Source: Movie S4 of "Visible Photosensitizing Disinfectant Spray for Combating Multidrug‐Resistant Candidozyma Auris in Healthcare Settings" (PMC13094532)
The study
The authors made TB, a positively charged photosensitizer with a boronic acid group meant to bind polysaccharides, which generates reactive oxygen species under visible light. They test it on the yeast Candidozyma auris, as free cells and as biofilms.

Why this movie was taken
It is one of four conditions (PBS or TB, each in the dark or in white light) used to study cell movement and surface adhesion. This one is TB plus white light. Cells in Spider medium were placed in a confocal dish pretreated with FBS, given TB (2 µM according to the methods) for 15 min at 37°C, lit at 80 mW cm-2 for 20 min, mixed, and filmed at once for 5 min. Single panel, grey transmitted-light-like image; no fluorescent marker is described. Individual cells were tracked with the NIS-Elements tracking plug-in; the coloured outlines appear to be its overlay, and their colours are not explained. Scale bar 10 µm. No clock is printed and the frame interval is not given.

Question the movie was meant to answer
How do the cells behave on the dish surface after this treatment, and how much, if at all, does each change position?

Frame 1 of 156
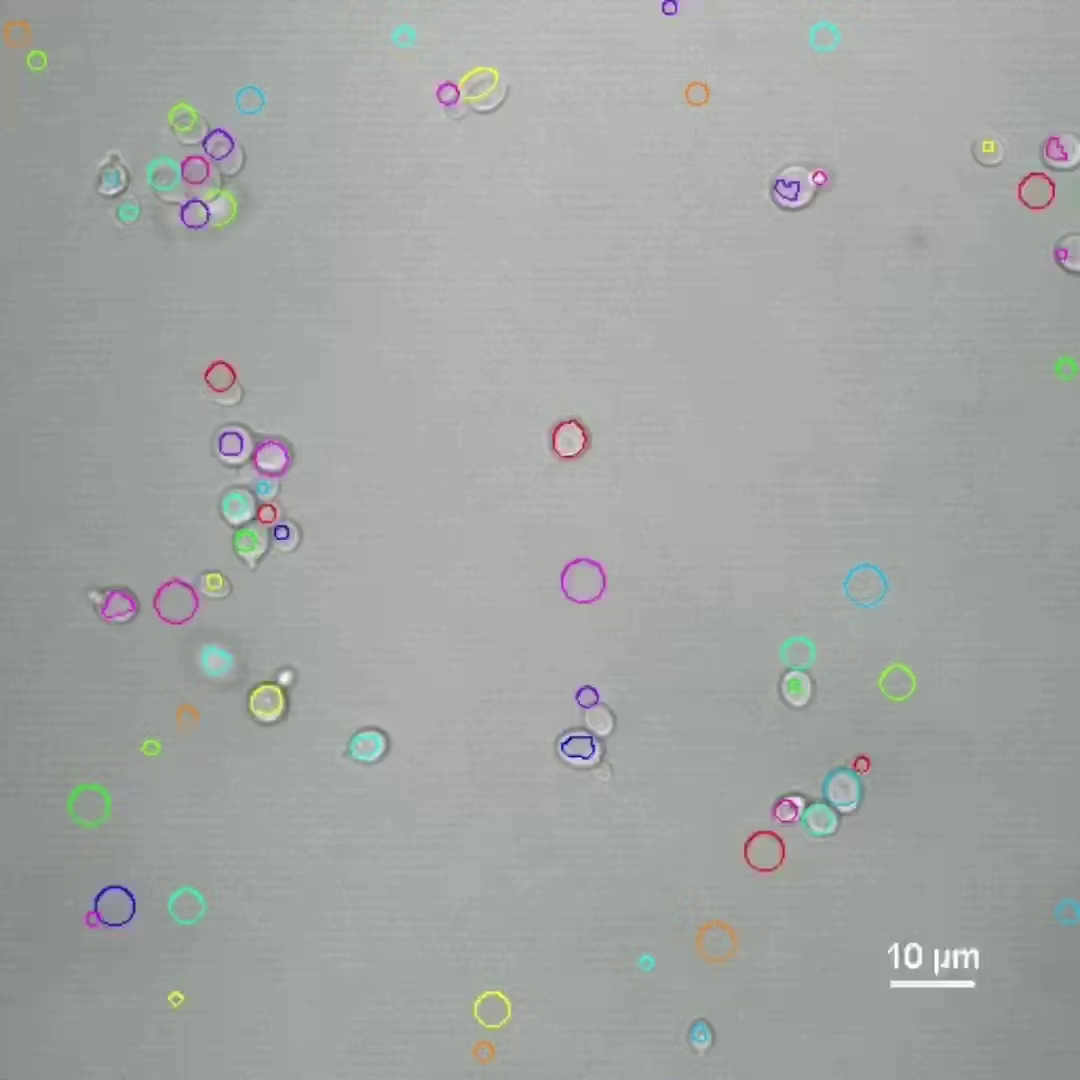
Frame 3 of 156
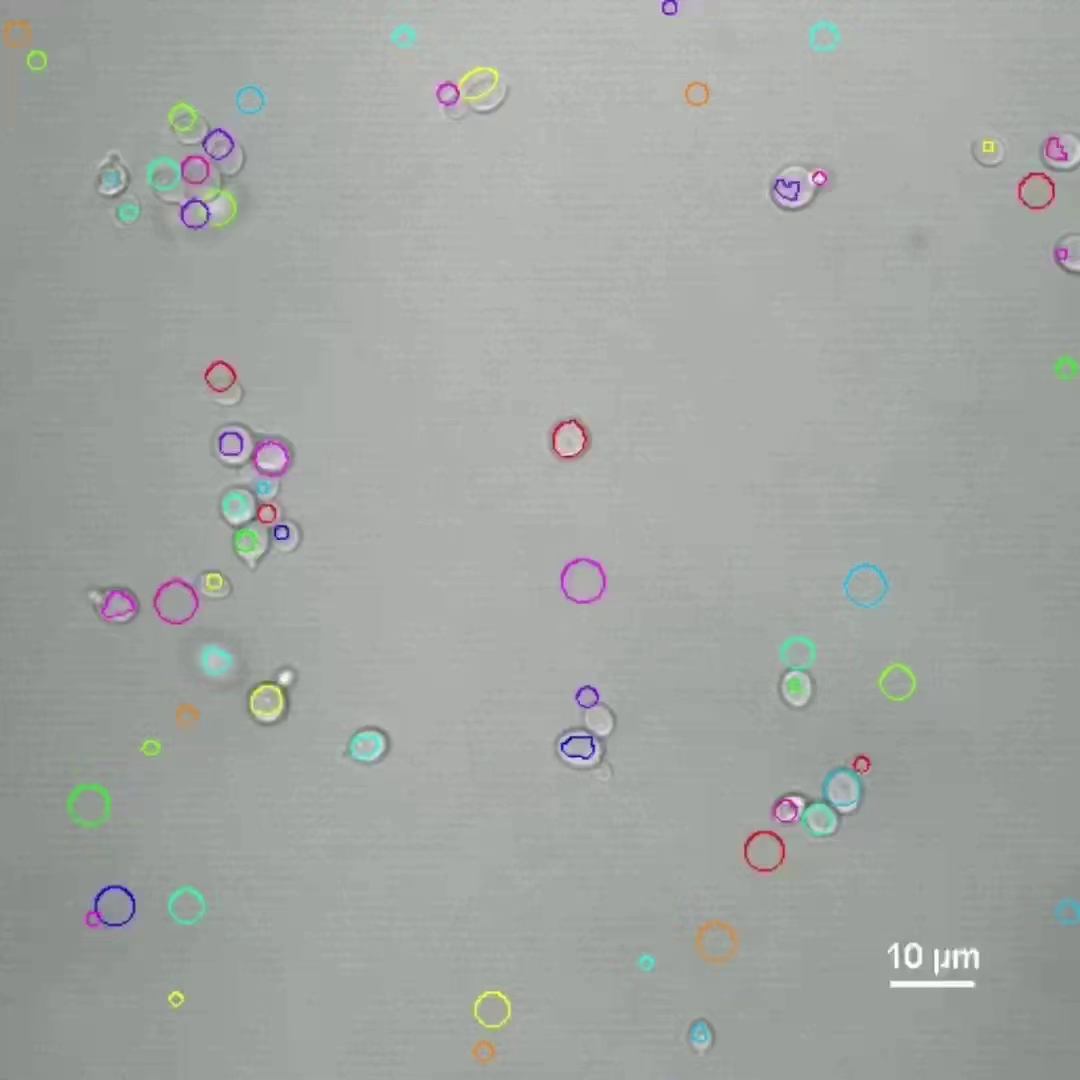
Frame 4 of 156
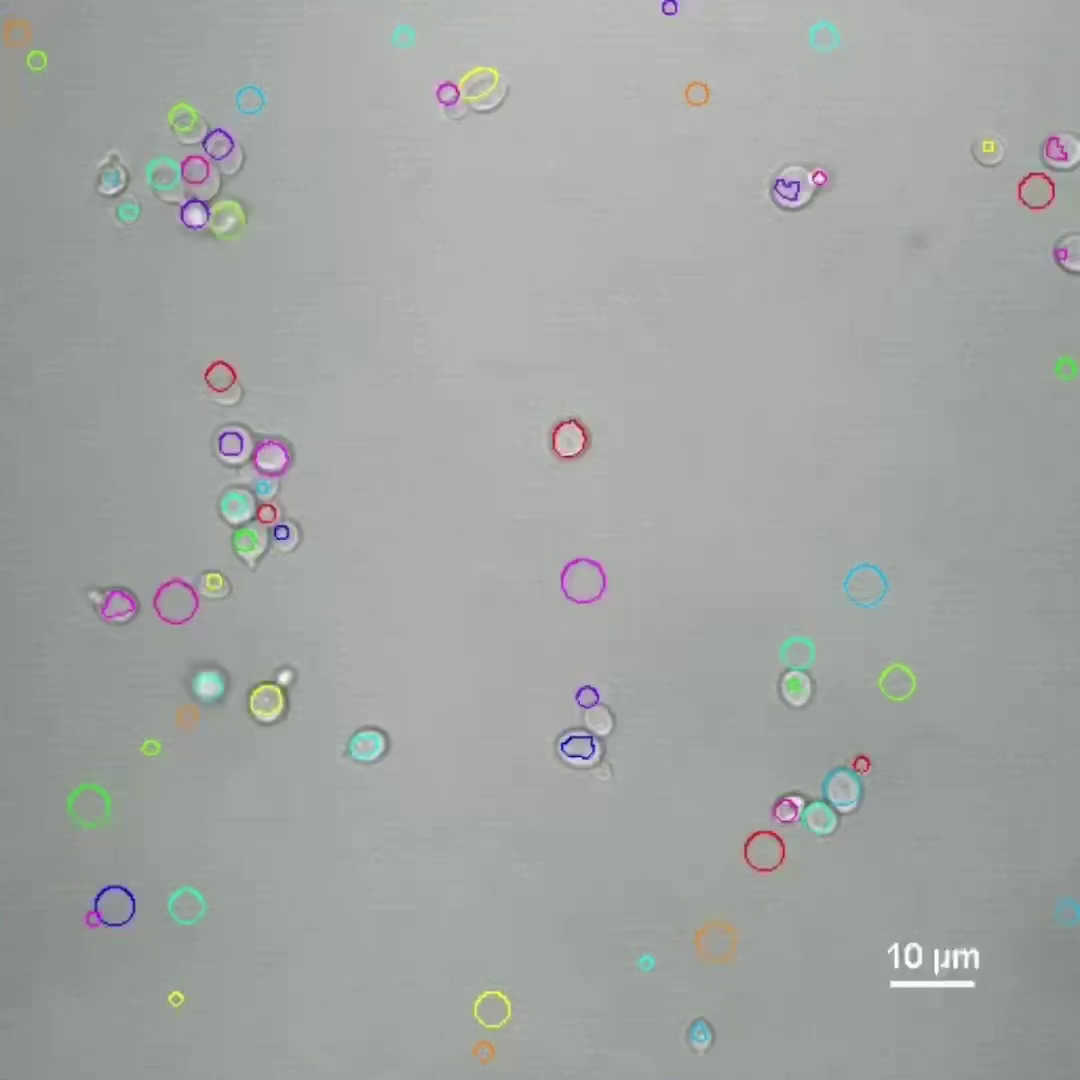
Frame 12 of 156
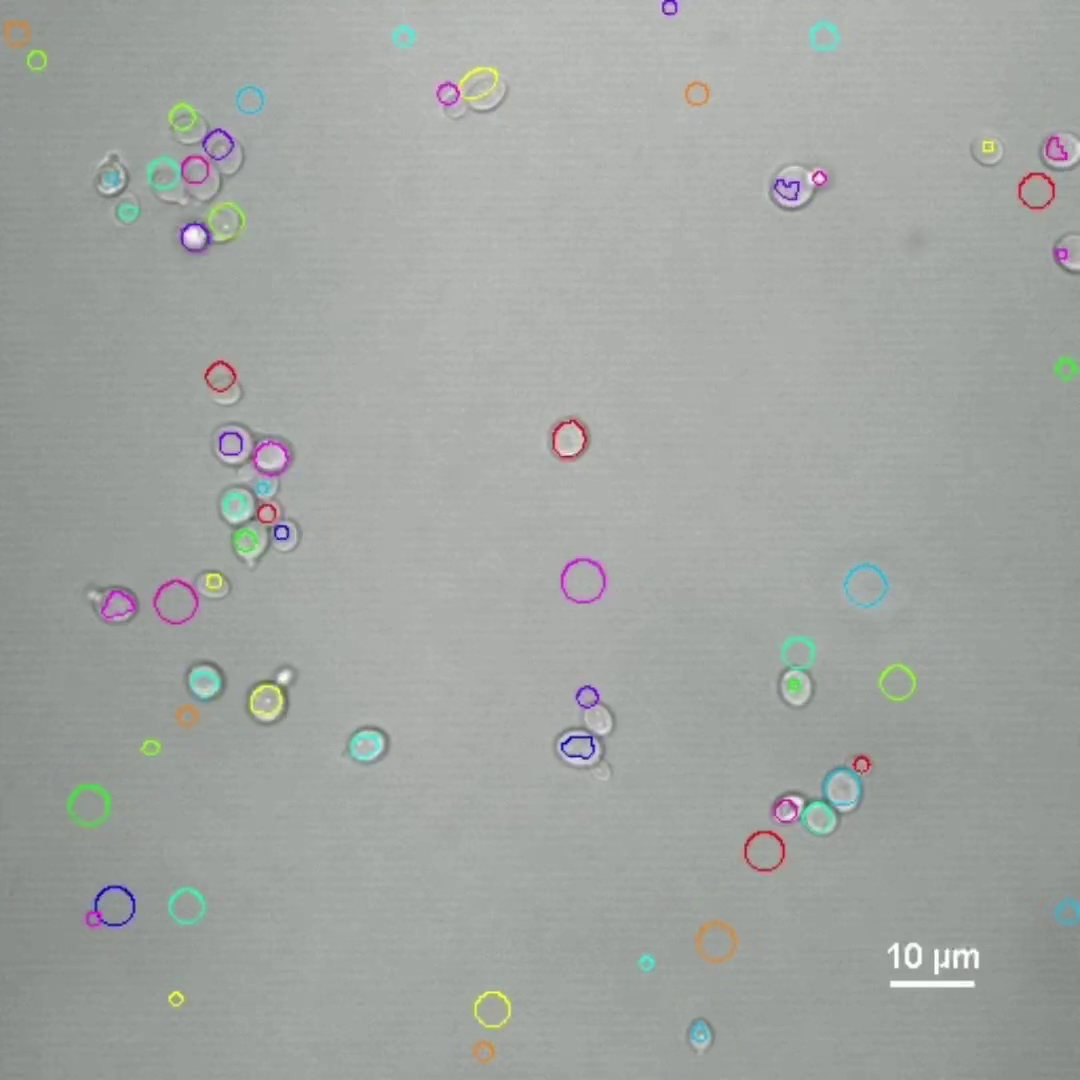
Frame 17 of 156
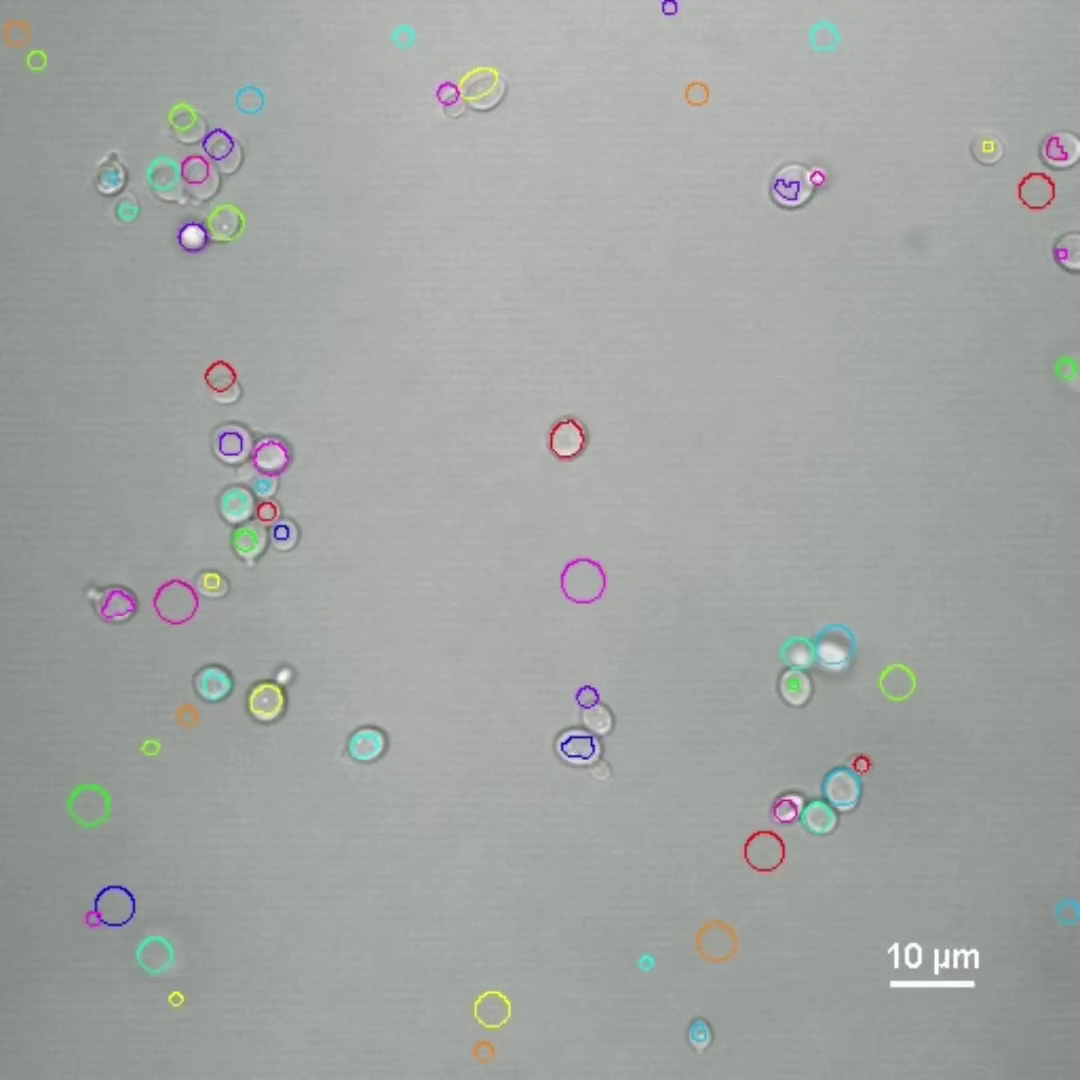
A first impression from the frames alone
Tracking outlines stay almost fixed while resident cells drift out of them. Frames: at the start the outlines sit around or within the cells. By the end, the outlines on the large budded cell and its single neighbour lie at almost the same place, but have shrunk to the lower part of a cell that has moved toward the upper side by over a micrometre. Other rings sit on empty background before a cell arrives and then jump to it. Inference: at least some displayed outlines are tied to a fixed region, so derived displacements could be too small for residents and falsely large for arrivals. This bears directly on the question the movie was made to answer.

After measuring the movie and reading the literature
Shared image drift, half-followed by outlines, mimics movement
In the film of treated yeast, 31 of 37 cells already settled at the start slide together by about 1.6 µm, while 8 of 16 software outlines checked stay frozen and 8 follow the slide, so the paper's sign of increased movement among settled cells is probably mostly drift of the image; the cause of the slide was not tested independently.

First, what could not be tested. The exported tracks are not published, and the one fixed mark I tried failed, so the cause of the slide below is inferred.

Yeasts do not swim or crawl (established knowledge), so settled yeast should jiggle, be carried, or stay. The paper tracked Candidozyma auris after a light-activated drug and concluded that treatment makes cells more mobile and less adherent.

The first reader saw outlines stay put while cells slip out. That is right for half of those I could match: 8 of 16 never moved and 8 followed their cell. The outline in the large budded cell keeps its shape and place; it did not shrink. Of 49 isolated outlines, 24 enclose only background near the start, against 0 of 39, 6 of 57 and 0 of 37 in the controls. The likely reason, inferred, is that the software redraws a stored outline, also backwards in time, where it finds no cell.

The proposed consequence needs turning round. The residents' movement is mostly one shared slide. Of 37 cells picked from frame 10 without regard to their end position, 31 finish within 2 px of the same 1.6 µm shift and 33 within 4 px; one of the others is a well-matched real exception, a cell that was just landing. The controls shift only 0.1-0.2 µm. So frozen outlines hide a shift that is probably not behaviour, and outlines that follow it count it as movement.

This touches a published number. The paper's treated MSD is about 0.62 µm² at 224 s with exponent 1.57, called super-diffusion. The 16 displayed outlines give 0.647 at 215 s with exponent 1.61. The cells themselves give 1.48; with the shared shift removed, 0.084 for all 37 and 0.033 for the 33 well matched, with exponents 0.56 and 0.24. Corrected controls, measured on selected cells, span 0.006-0.116.

Against this reading: 5 of 12 late arrivals depart from the shared path by 3-7 px after coming into view, so newly landed cells may move on their own, or still be settling. My outline MSD for PBS with light, 0.208, is well above the published curve, so the close match for S4 may be partly luck.

Arrivals are a real difference in S4. They fit settling after mixing, but I did not test that. There is one movie per condition. Drift raising an exponent is textbook; only its application here is new, and I found no mention of drift or registration in the passages read. Recomputing the authors' MSD after registering the images on settled cells would decide it.

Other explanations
(a) Residents truly mobilised by treatment, as the paper reads it: 0.05 for the 31 of 37 that move in parallel; cannot be excluded for up to 6 of 37, and 5 of 12 arrivals do move on their own. (b) The whole attached layer slides or is pushed by flow: 0.07; needs the same speed for singles and clusters, and no positional gradient was found, but no fixed mark rules it out. (c) Only the drawing lags, exported tracks are right: 0.15; resident cells would then give 1.48 µm², not about 0.62, although averaging rules are unknown. (d) Video compression freezing the overlay: 0.02; neighbouring outlines move in the same frames. (e) Coincidence of the 0.647 and 0.62 values: possible, since arrivals with very long paths are left out of my 16 and it is unknown whether the authors included them.

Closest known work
Nearest opened: PMC13094532 (source; same movies and MSD, read as biology). PMC11354962 (opened, passages): review; drifted motion has its own MSD shape and alpha > 1 is superdiffusion; same principle. PMC11355451 (opened, passages): field-of-view motion must be separated from cell motion before cell velocities are computed; same problem, other cells. PMC4334513 and PMC8978553: abstracts only. Left as new: only that this applies to this paper's S4 and its exponent; the kind of error is well known.

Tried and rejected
Dark speck as fixed mark: two measurements disagreed. First outline tracker gave no output; the second mixed nearby like-coloured outlines, so only high-similarity matches count. The 21-outline MSD of 0.71 included poor matches; replaced by the 16-outline value 0.647. The 19-cell set was selected for a good end match; replaced as main evidence by 37 cells chosen from frame 10. The earlier figure of 5 of 7 arrivals came from a script that stopped early; the full list is 7 of 12. The controls were not re-measured with unselected cells. Movie S5 not opened: biofilm stack.

